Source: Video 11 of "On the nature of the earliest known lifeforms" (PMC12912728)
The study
The authors turned a Gram-positive bacterium, Exiguobacterium strain-Molly, into protoplasts (cells without a cell wall, called EM-P). They grew them in salty medium meant to resemble early-Earth coastal water, followed their growth, reproduction and breakdown by microscopy, and compared their shapes with published images of Archaean microfossils.

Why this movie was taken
It is one of a set of live movies of EM-P cells made to document how these cells reproduce. The culture conditions given are half-strength tryptic soy broth with 7% (w/v) Dead Sea Salt at 30 °C. The movie is a single greyscale panel with no visible fluorescent colour; it looks like phase contrast, which the paper uses for similar images, but the caption does not name the method. No clock is printed, and the frame interval and total duration are not stated. The scale bar is at lower left; the caption gives it as "5mm", presumably a misprint for 5 µm.

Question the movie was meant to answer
What forms do EM-P cells and any structures associated with them take, and do they move or change during the recording?

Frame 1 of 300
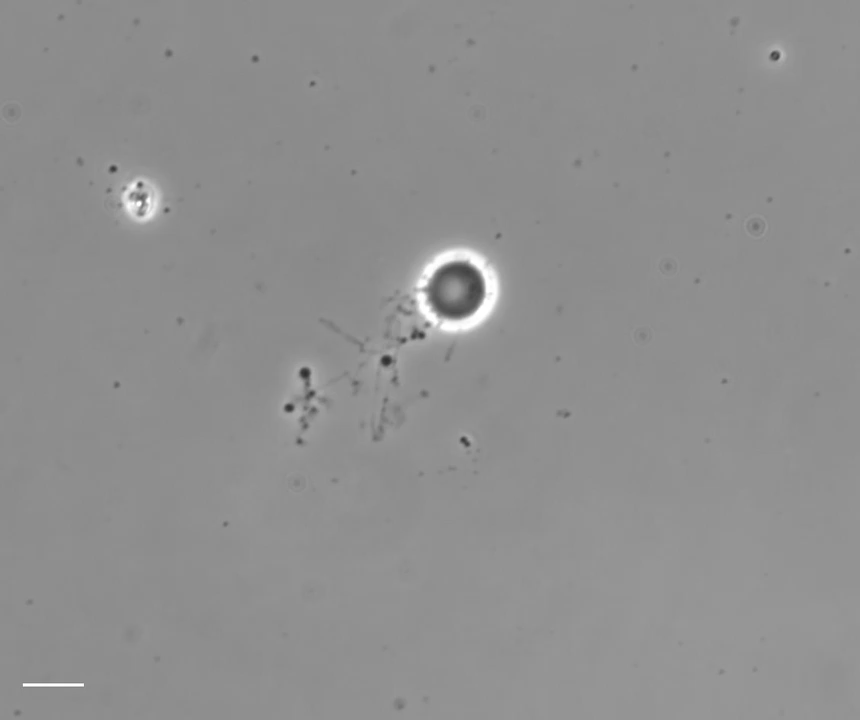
EM-P is a Gram-positive bacterium living without its peptidoglycan wall, so only a membrane bounds the cytoplasm. Tension in that membrane and osmotic balance with the salty medium set its shape, which is why the large cell here has rounded into a near-sphere about 4.4 µm across if the scale bar is 5 µm. Its dense, strongly refracting body suggests that it still holds concentrated cytoplasm.

In other wall-less bacteria (L-forms), excess membrane synthesis can deform the surface into tubes and vesicles that pinch off without the usual division machinery (PMC4244569). Earlier work on EM-P describes filaments that bead into strings of daughter cells (PMC10963365). Something like this may have produced the loose network beside the cell: thin filaments, some beaded, with dense spherical bodies of about 1 µm or less along them and in a cluster farther out. On that side dark strands or beads interrupt the cell's halo, one of them running to the cell edge, so some network material probably touches the cell; one frame cannot show continuity. The bodies could be daughter cells on membrane tethers, or membrane remnants of a lysed cell.

A smaller, granular cell lies apart, perhaps full of internal vesicles or breaking down, and many tiny particles are scattered around, possibly released vesicles or daughters. The recording will test whether the network is tethered and flexible, and whether any of its bodies grow, separate or simply jiggle by Brownian motion.

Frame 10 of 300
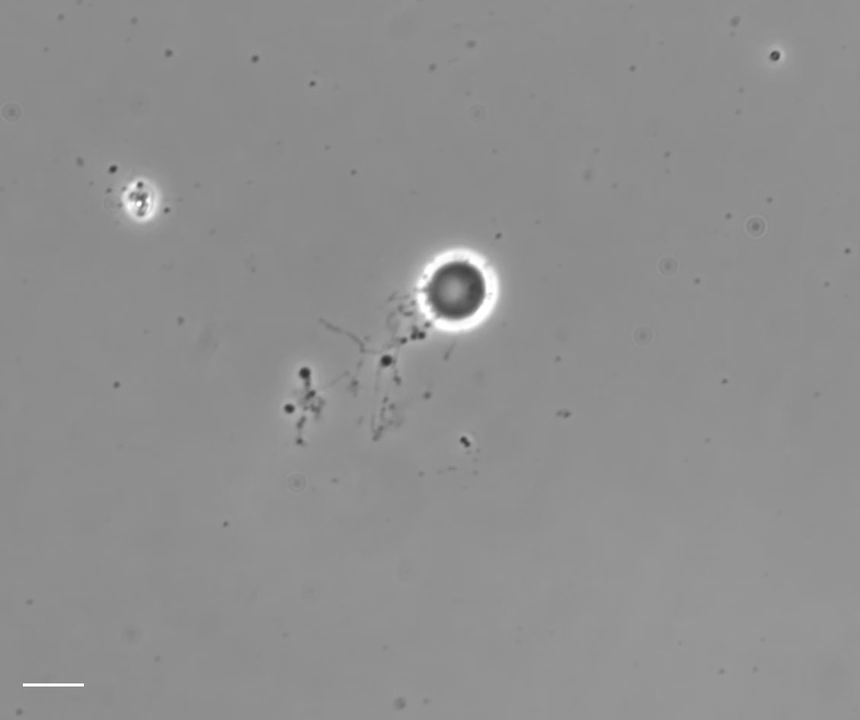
The filaments of the network are flexing while the bodies they carry stay almost fixed, so this is a soft structure pinned at several points. The strand reaching away from the large cell has gone from nearly straight to bowed, and the thin, beaded branches in the outer cluster have rearranged, yet the three largest dense bodies have hardly moved. The strands show no common direction of movement, so thermal agitation of thin, pliable strands probably explains it better than active motility. Such low stiffness fits membrane tubes, though strands of lysis debris could flex the same way. The dense bodies are probably stuck to the glass or held by several tethers.

The largest movement is away from the network, beyond the large cell. A small dense body at the end of a faint tail shifts by about 1.4 µm while the tail's far end stays where it was, so it is probably swinging on a short tether that is stuck at its other end.

The filament junction now appears joined to the beads beside the large cell, which supports a connected network but does not prove continuity with that cell's membrane. The large cell keeps its size and roundness, and no body visibly grows or separates.

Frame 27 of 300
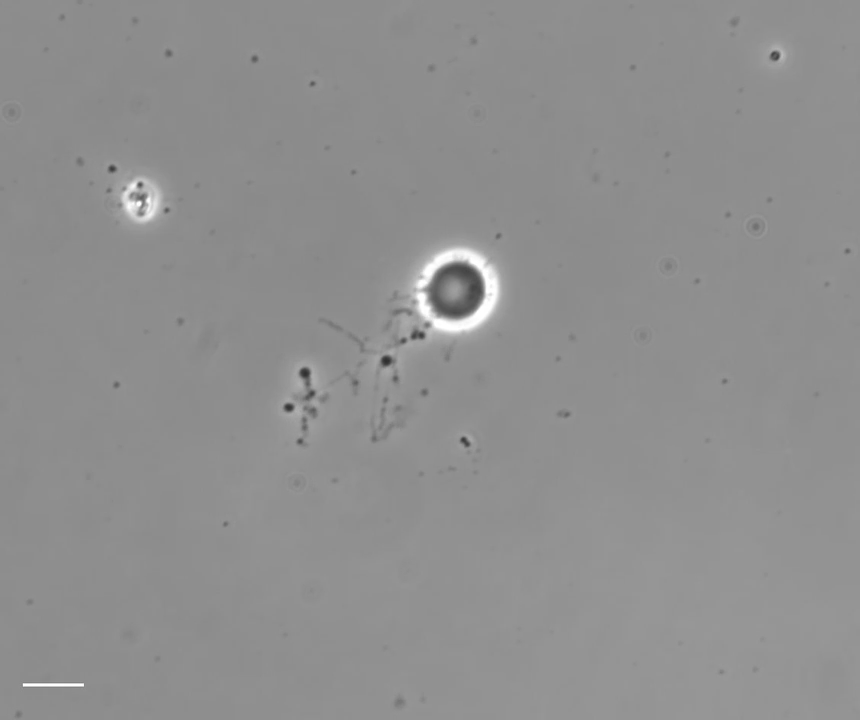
The network keeps fluctuating about the same anchor points, with no sign of growth or breakup. Below the large dense body nearest the cell, one smooth and one beaded strand converge on a shared tip. The beaded strand shifts and comes into clearer view, but its beads stay in line, so they are probably joined to each other rather than being particles that happen to lie close together. In the outer cluster the loose side material swings and refolds while the dense bodies hold their places.

A tube of fluid membrane can break into a string of beads under tension, and in L-forms such strings can yield daughter cells. The beads here could be that or vesicles left on lysis remnants, and motion alone cannot tell which. Nearby unattached particles wander or pass through focus, as expected from Brownian motion. The paired small body stays paired, and the large cell remains round and unchanged in size, so no division or release is visible yet.

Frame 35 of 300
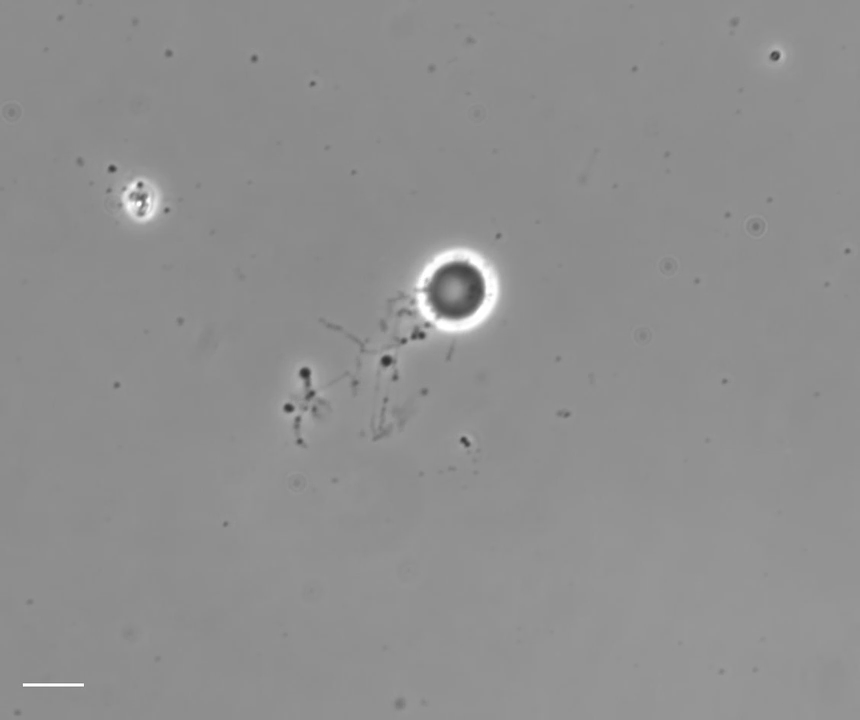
The network is still only fluctuating, and its parts differ in how freely they move. In the outer cluster, the beaded chain hanging below the dense bodies bends from nearly straight to bowed with its beads still in sequence, so the links between beads are flexible but hold. The loose material beside it opens into a faint fan, while the large dense bodies stay put. A fine straight strand keeps bridging this cluster to the branched filaments nearer the cell, which suggests one connected structure rather than two separate patches.

Next to the large cell, looped strands come into clearer view, and a short strand below it changes from forked to a single straight line, probably by swinging or tilting through focus. These may be tubes attached to its membrane: although its bright halo obscures most of the margin, a thin dark strand with a bead at its outer end still crosses the halo to the cell edge on this side. That supports contact, without showing that the membranes are continuous. The cell stays round and the same size, with no bead growing or detaching, so the network's origin, budding or lysis, remains open.

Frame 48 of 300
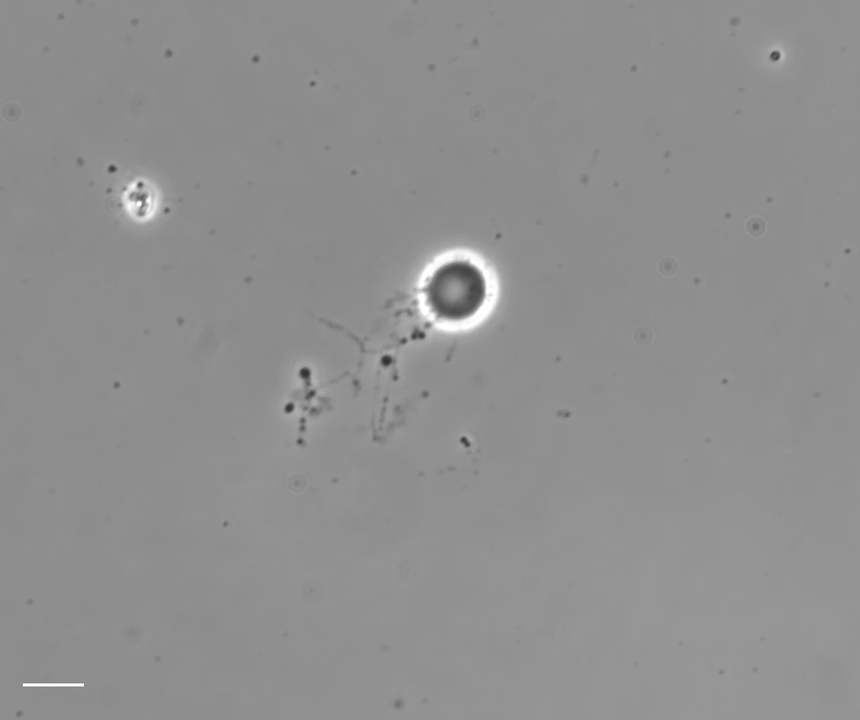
The network is still flexing around fixed points without being remodelled, and the outer cluster now shows that its bending reverses. The beaded chain below the dense bodies, bowed before, has straightened again with its end bead almost in place, and its separate beads are easier to resolve. The loose material beside it has folded from a faint fan into a more compact clump, as expected of a thin, pliable remnant or tube cluster driven by thermal motion.

The beads keep their order, with no clear fusion, growth or release. If this is a membrane tube that has broken into beads, that step was probably over before recording began, or is too slow to see here; vesicles stuck along lysis debris would look just as stable. The fine bridge to the branched filaments persists, while the free outer end of the branch blurs, probably tilting out of focus. The large cell stays round and unchanged, so its osmotic balance appears steady, with no sign that it is currently feeding material into the network.

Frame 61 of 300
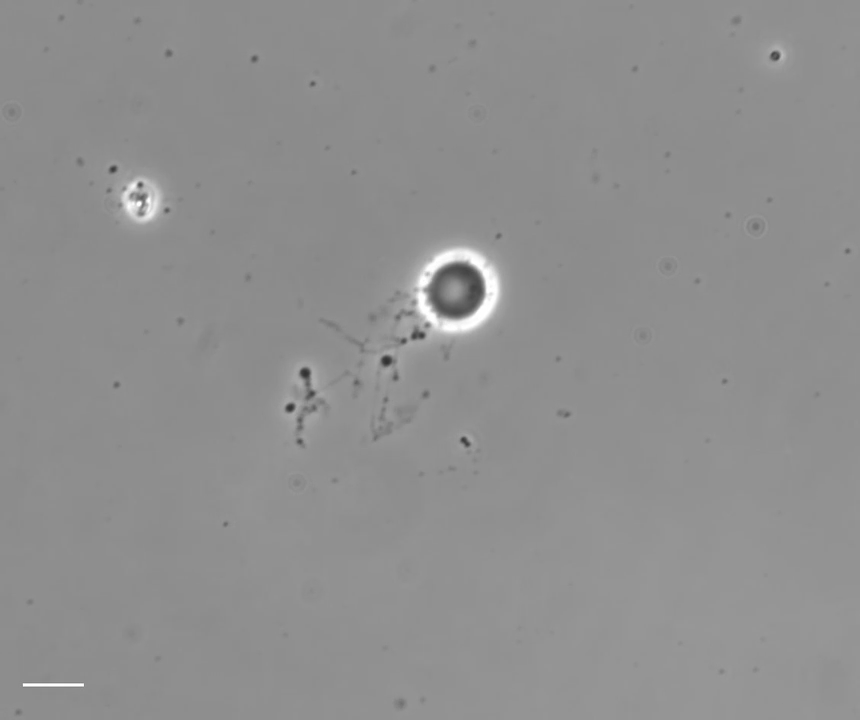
The network is still flexing reversibly, but part of it now looks more like a thin film than a string of tubes. Beside the tip where the smooth and beaded strands meet, the hazy material has unfolded into a faint patch reaching toward the small body nearby, with fine granules along its lower edge. A floppy membrane sheet or collapsed vesicle would look like this, which tilts the evidence slightly toward remnants of a burst cell. A tangle of tubes lying partly out of focus could give the same appearance, so budding is not excluded.

The short strand below the large cell has gone from a single line back to a fork. This reversal supports the earlier reading that its two arms swing or tilt into line, rather than fuse. In the outer cluster, the compact clump loosens into a curled strand while the dense bodies stay anchored and the beads keep their order. The large cell remains round, with no visible growth or release.

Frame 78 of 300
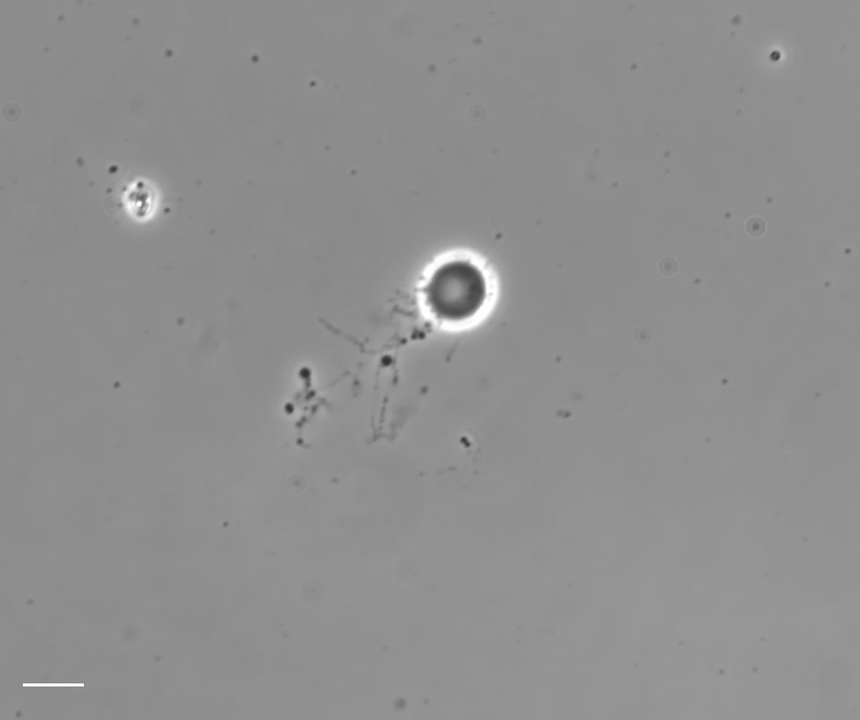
The network is still fluctuating without growing or breaking. The hazy film beside the two descending strands has lost its granular edges and become a smoother, fainter patch of similar extent, as expected if a thin, floppy sheet tilts or moves out of focus. Next to it, a beaded strand now runs crosswise from the strands' lower end and then turns up toward the patch. The smooth and beaded strands, described earlier as meeting at a point, may therefore be joined to the patch through this strand. Strands bordering a film fit a collapsed membrane slightly better than separate budding tubes, but overlapping tubes at different depths could look the same.

The fork below the large cell has closed to a single line again, a second reversal that argues against fusion of its arms. In the outer cluster, the beaded chain bends and a gap shows above its end bead, yet that bead stays in place, so the link is probably out of focus rather than cut. The large cell remains round and unchanged, with no visible budding or release.

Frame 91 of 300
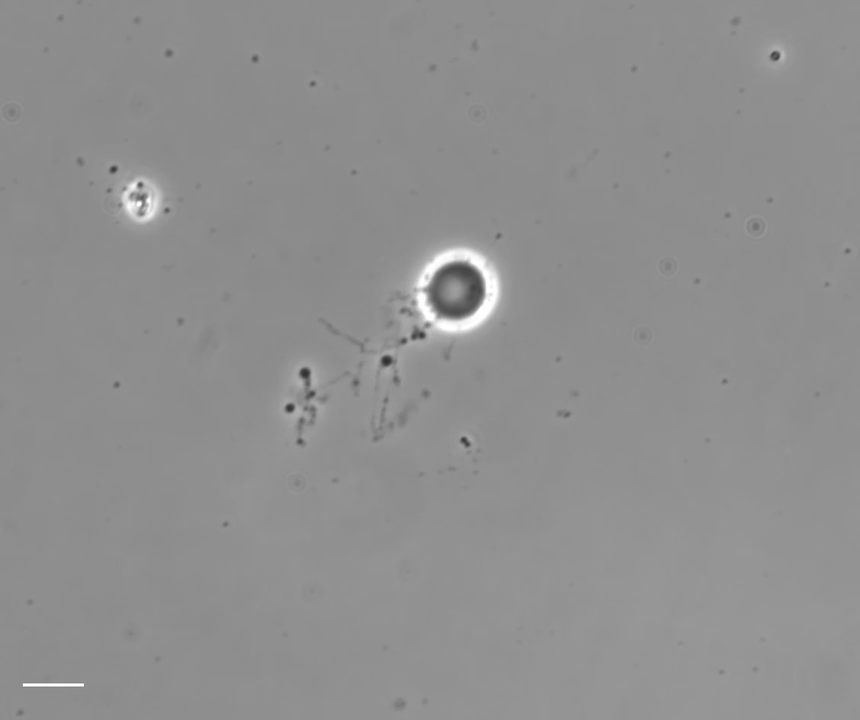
The network keeps flexing without lasting change. The crosswise strand at the lower end of the smooth and beaded strands has folded away, so they converge on a shared tip again. The film beside them now slants as a granular band from that tip toward the nearby small body. The crosswise strand was therefore probably a mobile edge of this film rather than a fixed bridge, which fits a floppy membrane hinged at the tip.

In the outer cluster, the loose material gathers into a clump, then opens into a beaded, curled strand beside the main chain, while the dense bodies stay anchored. Beyond the large cell, the small body with a tail swings and blurs as it leaves focus, but the far end of the tail keeps its place. It therefore behaves as a body on a flexible tether about 2.3 µm long, stuck at one end, probably to the glass. If the tether is the same kind of material as the network, strands can persist with no cell at their base, which fits lysis debris but also detached tubes.

The large cell stays round, with no visible budding or release.

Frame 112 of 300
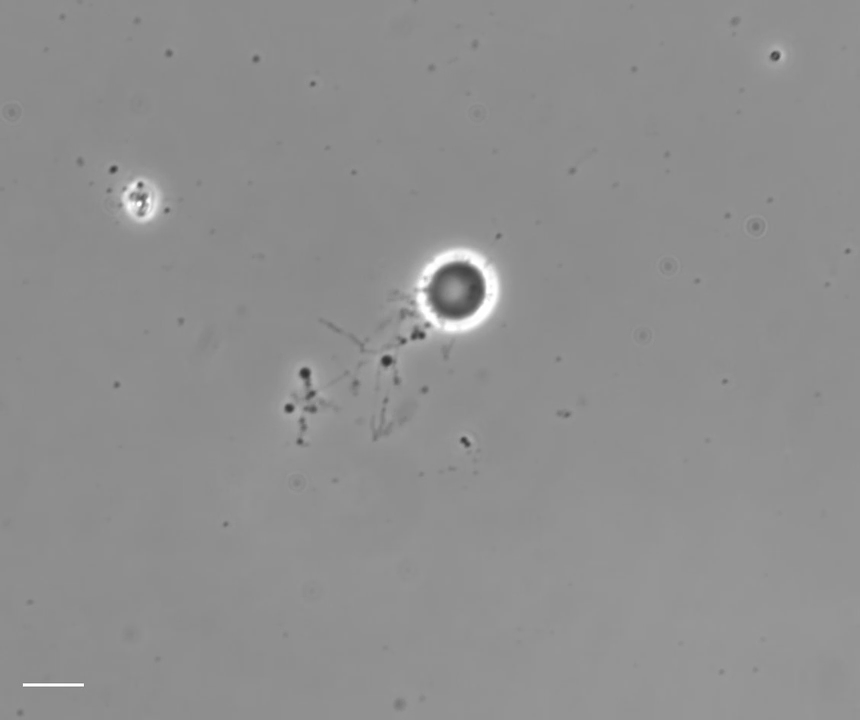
The network keeps flexing about its fixed bodies, and nothing in it visibly grows, fuses or is released. The film hinged at the tip of the two descending strands now looks like a more continuous, leaf-shaped patch reaching toward the nearby small body, where before it was broken into granules. A thin membrane sheet turning more face-on would do this, which mildly favours collapsed membrane over a row of separate buds, though focus could contribute. In the outer cluster, the curled strand folds back against the main chain and a faint strand swings out sideways, while the dense bodies hold their places.

Beyond the large cell, the tethered body swings to and fro about the fixed end of its tail and returns to sharp focus as a small dense sphere on a thin line. A vesicle on a membrane tether would look like this, whether it came from a broken bead-chain or from lysis. The large cell stays round and unchanged.

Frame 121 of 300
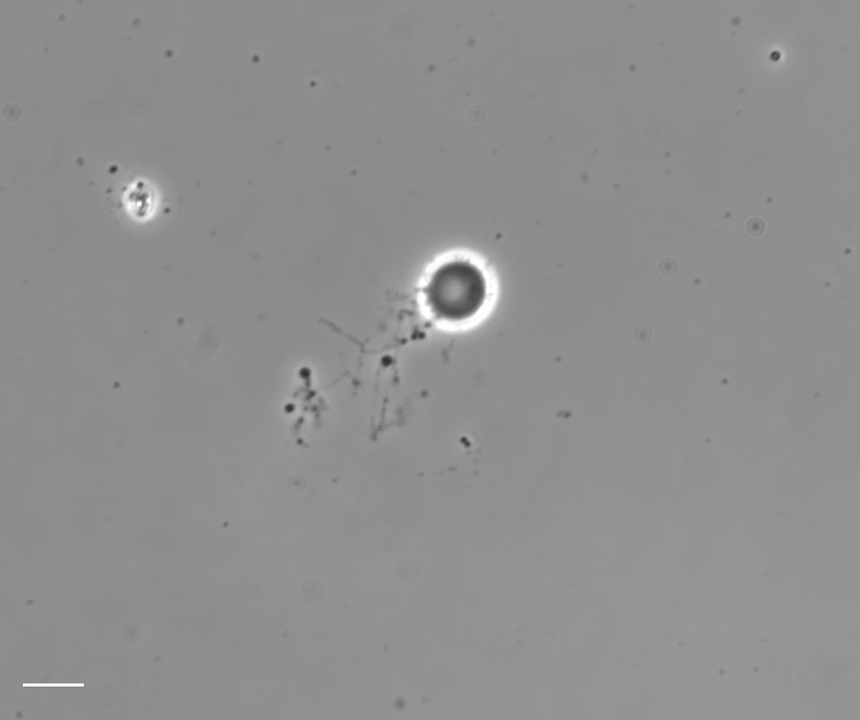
The network keeps flexing around its fixed bodies without growing or breaking. The film hinged at the tip of the two descending strands has lost its leaf shape: a thin line now runs from the tip to a small hazy patch. A floppy sheet folding until one margin lies edge-on would look like this, though strands shifting in depth could too. In the outer cluster, the lower beaded chain blurs and then reappears bowed, with its end bead in place, while the side material swings from a sideways strand to a hanging fringe. The strand below the large cell again closes to a line and reopens.

A thin strand now appears to link the filament junction with the bridge to the outer cluster, strengthening the case for one connected structure.

Beyond the large cell, the tethered body swings around the tail's far end, which does not move, so body and tail are joined and the pair is held in place. Thermal motion is enough to explain the swing; directed swimming is not evident. The large cell stays round, with no visible budding.

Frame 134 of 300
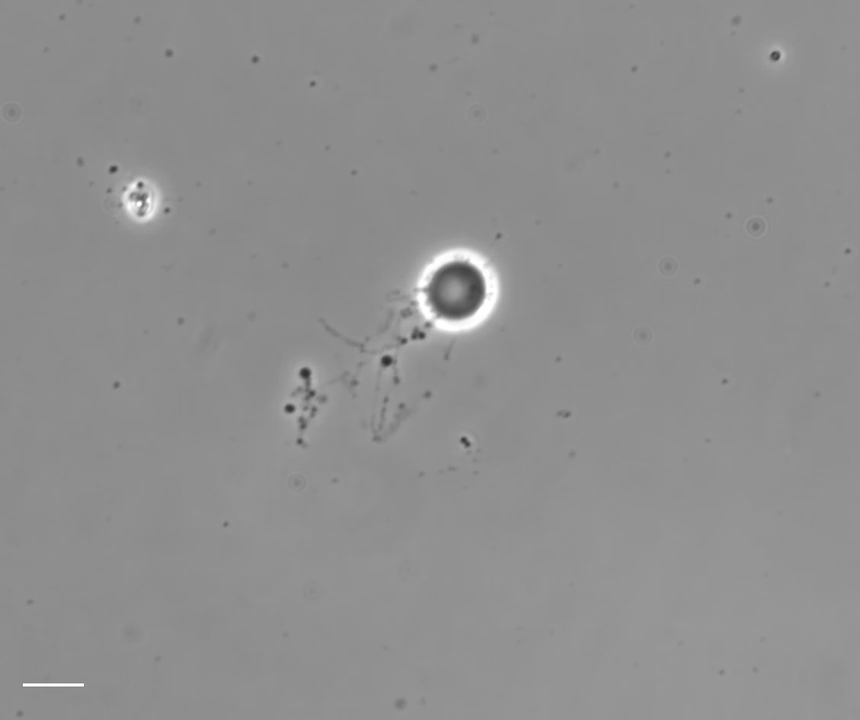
The network is still being bent and folded by what is probably thermal motion, with no lasting gain or loss of material. The film beside the two descending strands, last seen as a line and a hazy patch, has reopened into a granular band slanting from their lower end toward the nearby small body. That lower end briefly broadens into a short crosswise edge before narrowing again, so the "shared tip" is probably a small mobile fold or loop rather than a fixed junction. This return to earlier shapes fits a floppy membrane, though a string of tiny vesicles could also look granular.

In the outer cluster, the lower chain straightens with its beads in sequence, and the side fringe resolves into separate small beads. The branch nearer the large cell bows, while the bridge fades, probably by tilting out of focus.

Beyond the large cell, the tethered body blurs as it swings out of the focal plane, while the fixed end of its tail stays in view. The large cell stays round, with no visible budding.

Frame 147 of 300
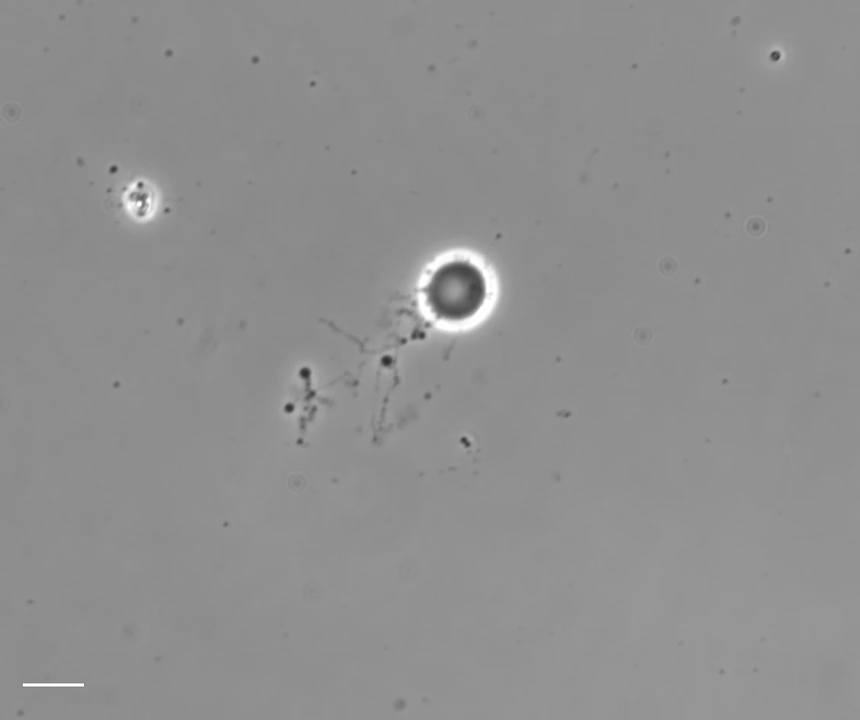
The network keeps fluctuating around its fixed points, with no visible growth, fusion or release. The film beside the two descending strands first draws into a narrow band meeting their lower tip, then spreads into a blurred patch with no visible link to it. Because the patch stays close by and blurs as the link disappears, the sheet has more likely tilted out of focus than torn free.

Against the large cell, hazy material resolves into a bent, partly beaded loop whose inner end runs into the halo. This fits strands anchored at the cell surface, though the halo still hides whether their membranes are continuous. The bridge to the outer cluster also returns, so its earlier fading was a focus effect. In that cluster the side beads gather, then swing out as a blurred strand.

Beyond the large cell, the tethered body comes back into focus and swings partway back around the unmoved end of its tail, so its earlier fading was also a focus effect. The large cell stays round and unchanged, so budding and lysis both remain possible origins.

